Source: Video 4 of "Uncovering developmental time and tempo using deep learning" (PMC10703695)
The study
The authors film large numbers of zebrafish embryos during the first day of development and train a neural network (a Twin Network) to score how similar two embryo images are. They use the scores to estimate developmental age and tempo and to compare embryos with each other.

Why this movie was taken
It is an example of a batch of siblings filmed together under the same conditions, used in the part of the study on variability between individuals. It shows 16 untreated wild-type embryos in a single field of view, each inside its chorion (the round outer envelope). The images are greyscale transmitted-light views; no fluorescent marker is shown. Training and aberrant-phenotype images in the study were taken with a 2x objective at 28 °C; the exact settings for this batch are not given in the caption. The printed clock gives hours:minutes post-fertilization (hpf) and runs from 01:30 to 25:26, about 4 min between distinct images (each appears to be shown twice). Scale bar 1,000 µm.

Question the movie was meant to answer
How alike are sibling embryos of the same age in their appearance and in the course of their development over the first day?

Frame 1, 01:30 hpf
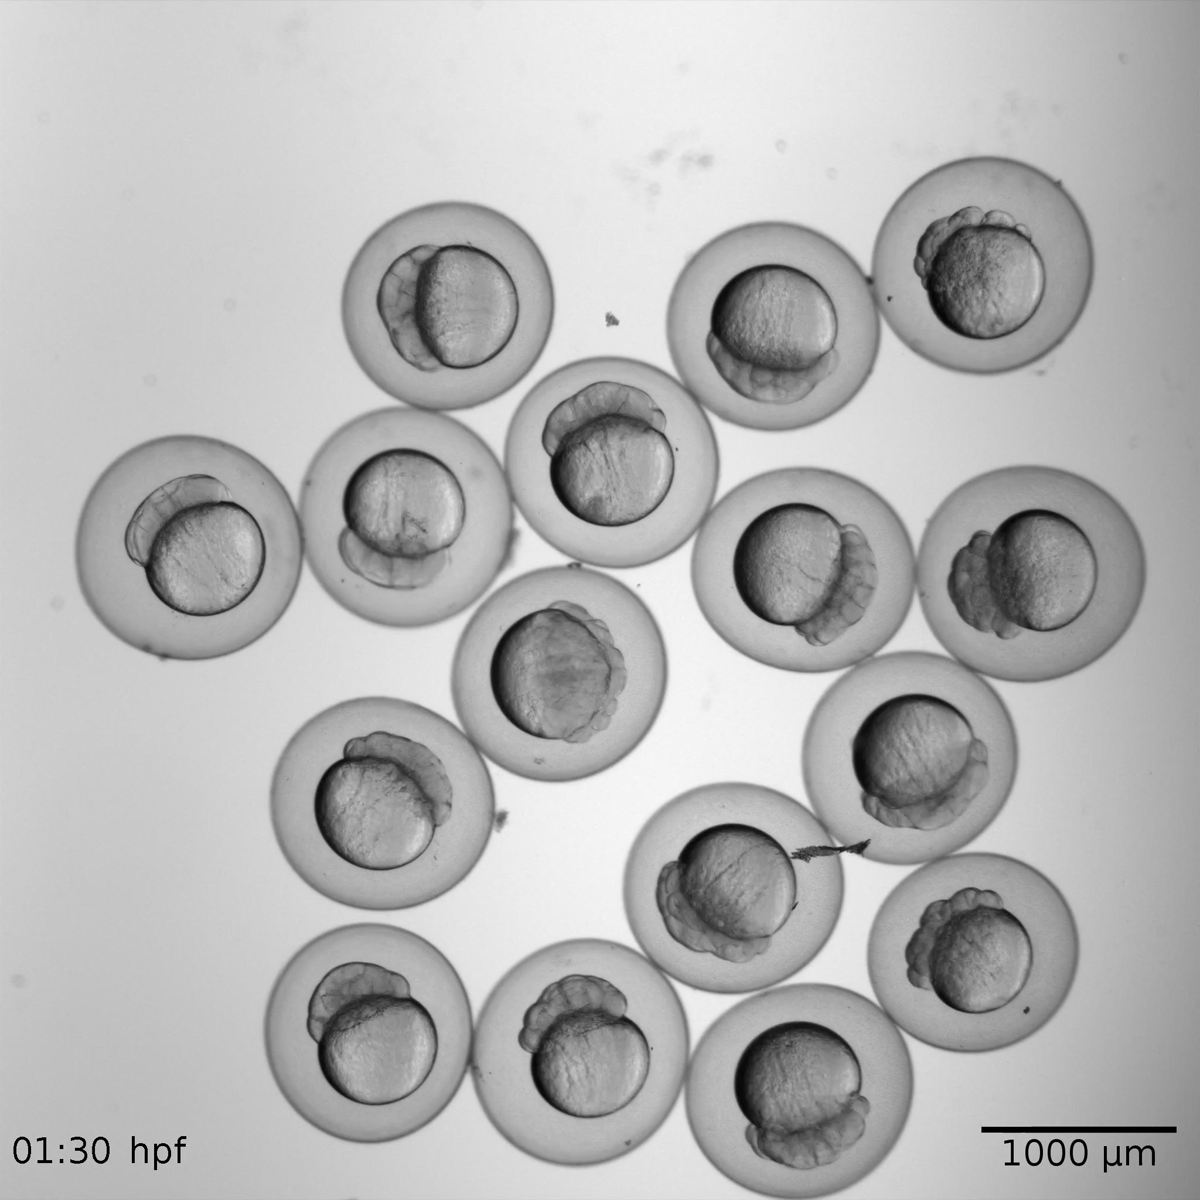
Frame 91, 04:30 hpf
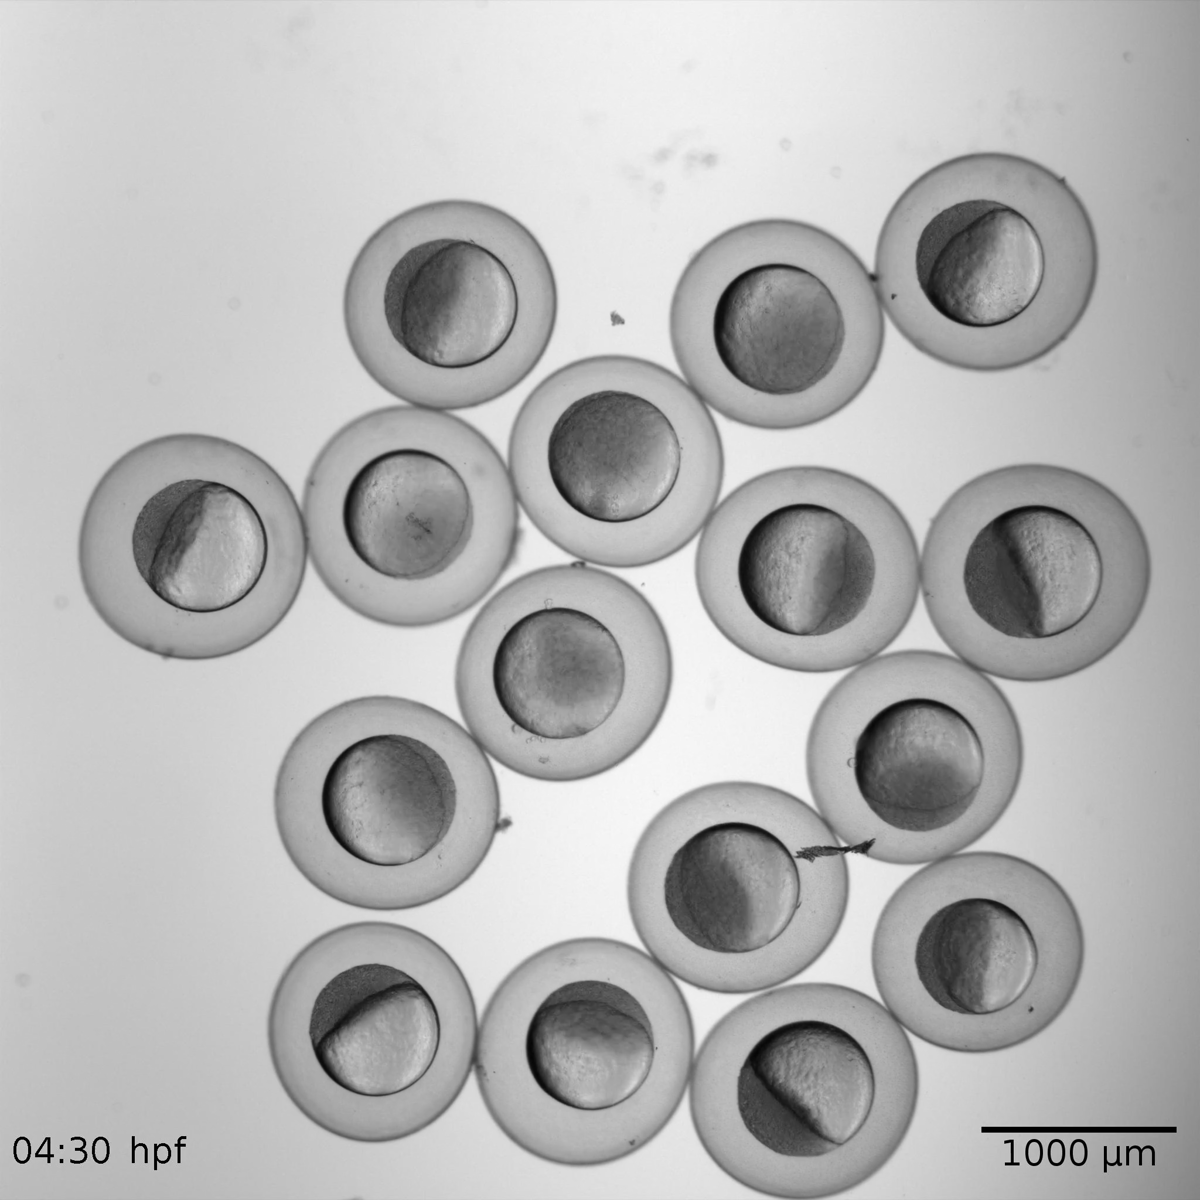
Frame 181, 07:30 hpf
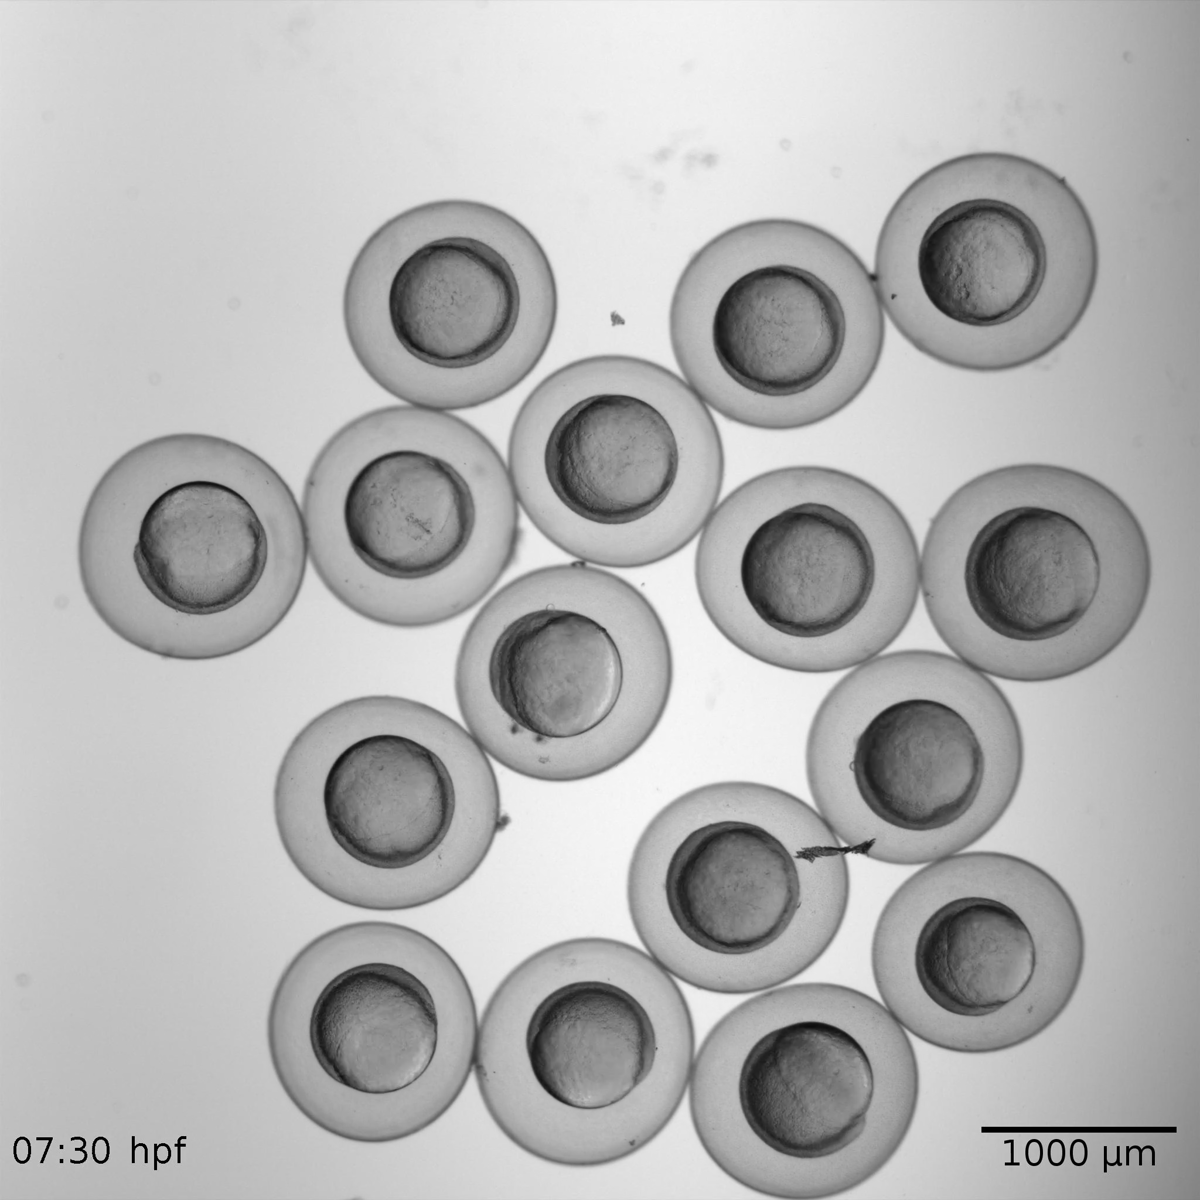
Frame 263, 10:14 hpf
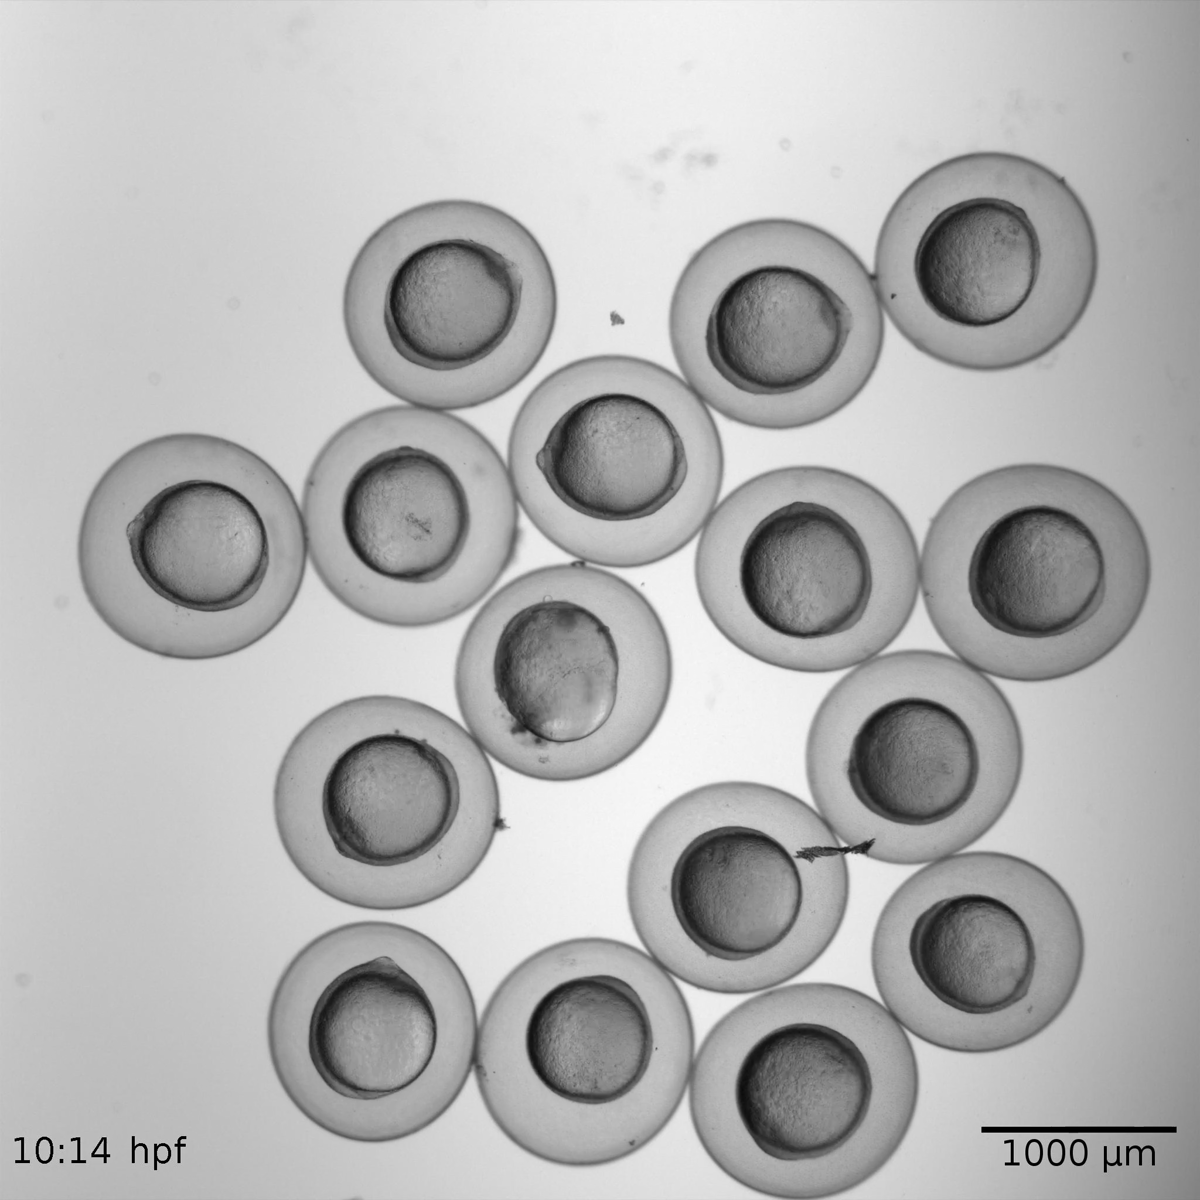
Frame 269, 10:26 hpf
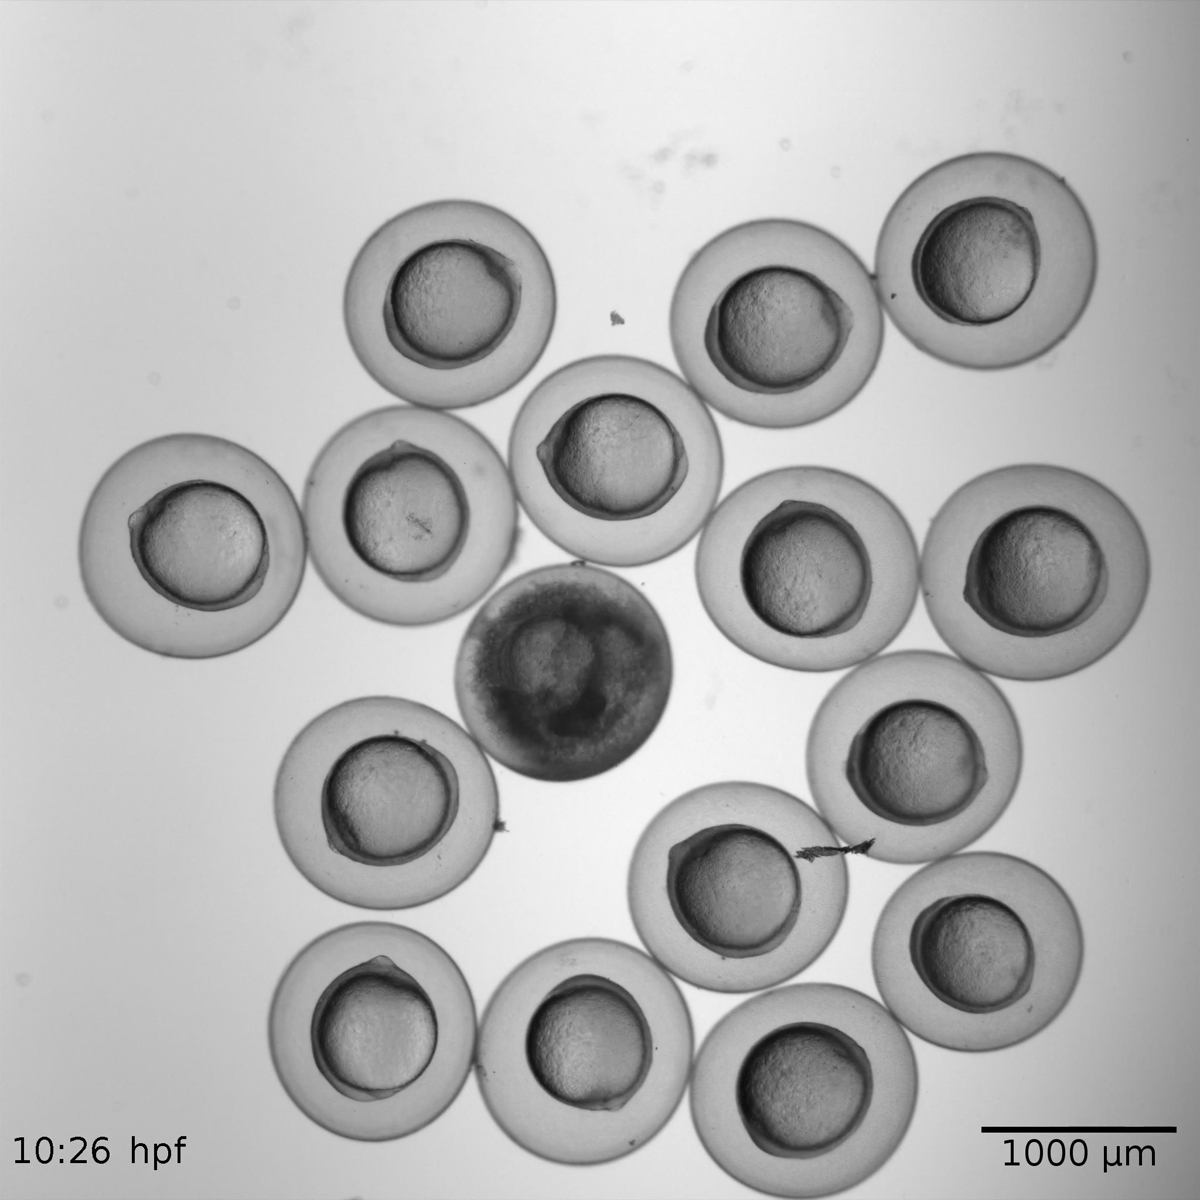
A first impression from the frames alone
A flat, spread blastomere rim at 01:30 comes nearly nine hours before epiboly failure and yolk burst. Seen: at 01:30 this is the only embryo whose blastomeres lie as a flat ragged rim and not a compact cap. By 02:50-03:30 it has a small mound of fine cells on a clear shoulder, then loose cells, a ragged crescent with bare yolk at 07:30, a waist at 10:14 and a burst yolk by 10:22. Established: maternal-effect defects in furrowing or adhesion can leave parts of the blastodisc without cells. Inference: the defect is set in the egg or first cleavages, and too few cells or poor margin integrity later prevents yolk enclosure. An untreated wild-type embryo could then be flagged as failing before zygotic transcription. With one embryo, this is a lead and not a rule.

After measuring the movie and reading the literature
Failing fish embryo already looked wrong at cleavage
In one of 16 untreated sibling zebrafish embryos, the one that burst at about 10 hours, the cells were already abnormally flat and separate at 1.5 hours, and by about 3 hours they had become a small island beside a clear shoulder, which resembles known early cell-division failures.

Two tests come first, because neither could be run. Nothing here labels membranes or nuclei, so failed cell division is inferred. And only one embryo of 16 starts flat and lyses, so prediction is untested.

What is seen is clear. At 01:30 the central embryo's blastomeres form a thin row of separate bumps around a nearly round yolk, while the 15 siblings carry thicker caps. With a circle fitted to the vegetal outline, its cap rises 34 um against 87±24 um, and it is lowest of 16 at all five times to 02:30. The size of the difference is soft: axes were hand-set, its circle is too large, and an earlier whole-outline fit ranked it only fifth of 16 at 01:30. Angular span does not show it to be wider.

Between about 02:20 and 03:10 cells collect in a small mound, peripheral outlines fade, and a clear shoulder and a separate patch of cells remain. The shoulder is bright below but not above in measurement. Loose cells, a crescent with bare yolk and a waist follow, and the yolk ruptures at 10:18. The authors' crop shows the same embryo; normal embryos in Videos 1 and 6 do not do this.

The likeliest meaning, for this embryo, is unstable early division that leaves an island of cells too small to enclose the yolk. The nearest paper opened, on cellular island (Aurora B) maternal mutants, describes such an island on an expanded syncytium. Adhesion loss is the main rival: cells are rounded and apparently separate at first. betty boop embryos also constrict and burst but are normal until 50% epiboly. With 15 of 15 siblings surviving, a fully penetrant maternal genotype is excluded; an egg-specific defect and early injury are not.

Two results speak against a rule. Sibling R3 extrudes cells from 01:46 and forms a normal blastula. At 22 °C, 3 of 9 embryos have split masses at 8 h, yet all 9 die.

The source paper reports this death and says failing embryos often leave the normal range early (Fig. 3), but its caption calls the phenotypes similar at the beginning. What remains new is small: the cleavage anatomy of one wild-type failure and a correction to that caption. Whether peripheral cells form and then collapse into the yolk stays open.

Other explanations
1. Loss of cell-cell adhesion with normal division, 25%. For: rounded separate cells, later loose cells. Against: peripheral outlines fade and a clear area appears. Extruded cells alone are not enough: sibling R3 extrudes from 01:46 and forms a normal blastula.
2. Injury, handling or temperature shock before filming, 10%. For: single embryo; cold embryos can split (3 of 9). Against: siblings in the same dish are unaffected, no wound visible.
3. Independent late failure with the early shape coincidental, 5%. For: n=1; 6 of 9 cold embryos without split masses also die. Against: abnormality is continuous from 01:30 and 0 of 15 siblings lyse.
4. betty boop-like margin constriction as the only defect, 3%. For: waist before rupture. Against: those mutants look normal until 50% epiboly. Constriction of a weak margin may still be the last step.
5. Viewing angle, 2%. Against: mound and shoulder are in side view from about 02:20.

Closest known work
Nearest: PMC2686166 (opened in passages; its figures not seen): cellular island / Aurora B maternal mutants. Same: island of cells on an expanded region, graded severity, embryos inviable. Different: mutant clutches with failed furrows from the first cleavage; here one wild-type sibling with visible peripheral cells at first, followed to yolk rupture.
PMC7179931 (opened in passages): maternal cleavage mutants with irregular blastomeres, cell sloughing at 4 h in cld, lysis in some arrest mutants. Different: mutants.
PMC2652113 (opened in passages): betty boop, margin constriction and yolk burst at 50% epiboly. Different: early development normal.
PMC10703695 (source, opened): early automatic deviation of failing embryos, no cleavage anatomy.
Abstract only: PMC3994051 (March8, E-cadherin), PMC10602791 (KimmelNet staging). Searches returned no zebrafish paper testing whether cleavage shape predicts lysis; the index covers only open papers' titles and abstracts.
Left as new: one wild-type time course, and a correction of the caption for one embryo.

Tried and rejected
A check segmentation was mis-centred (thumbnail header offset) and discarded. A check yolk circles crossed caps in several embryos. A check (circle fitted to whole outline) gave rank 5 of 16 at 01:30, against the reading; rejected because overlays show circles covering whole embryos. The vegetal-arc fit replaced them after these failures, with hand-set axes, so it is not blind; its circles for this embryo remain oversized. Aspect ratio, angular span and patch texture do not separate the embryo reliably. Loose cells rejected as a marker (R3). The predictive rule is not supported: 1 embryo here, and 6 of 9 cold embryos without split masses at 8 h also died.

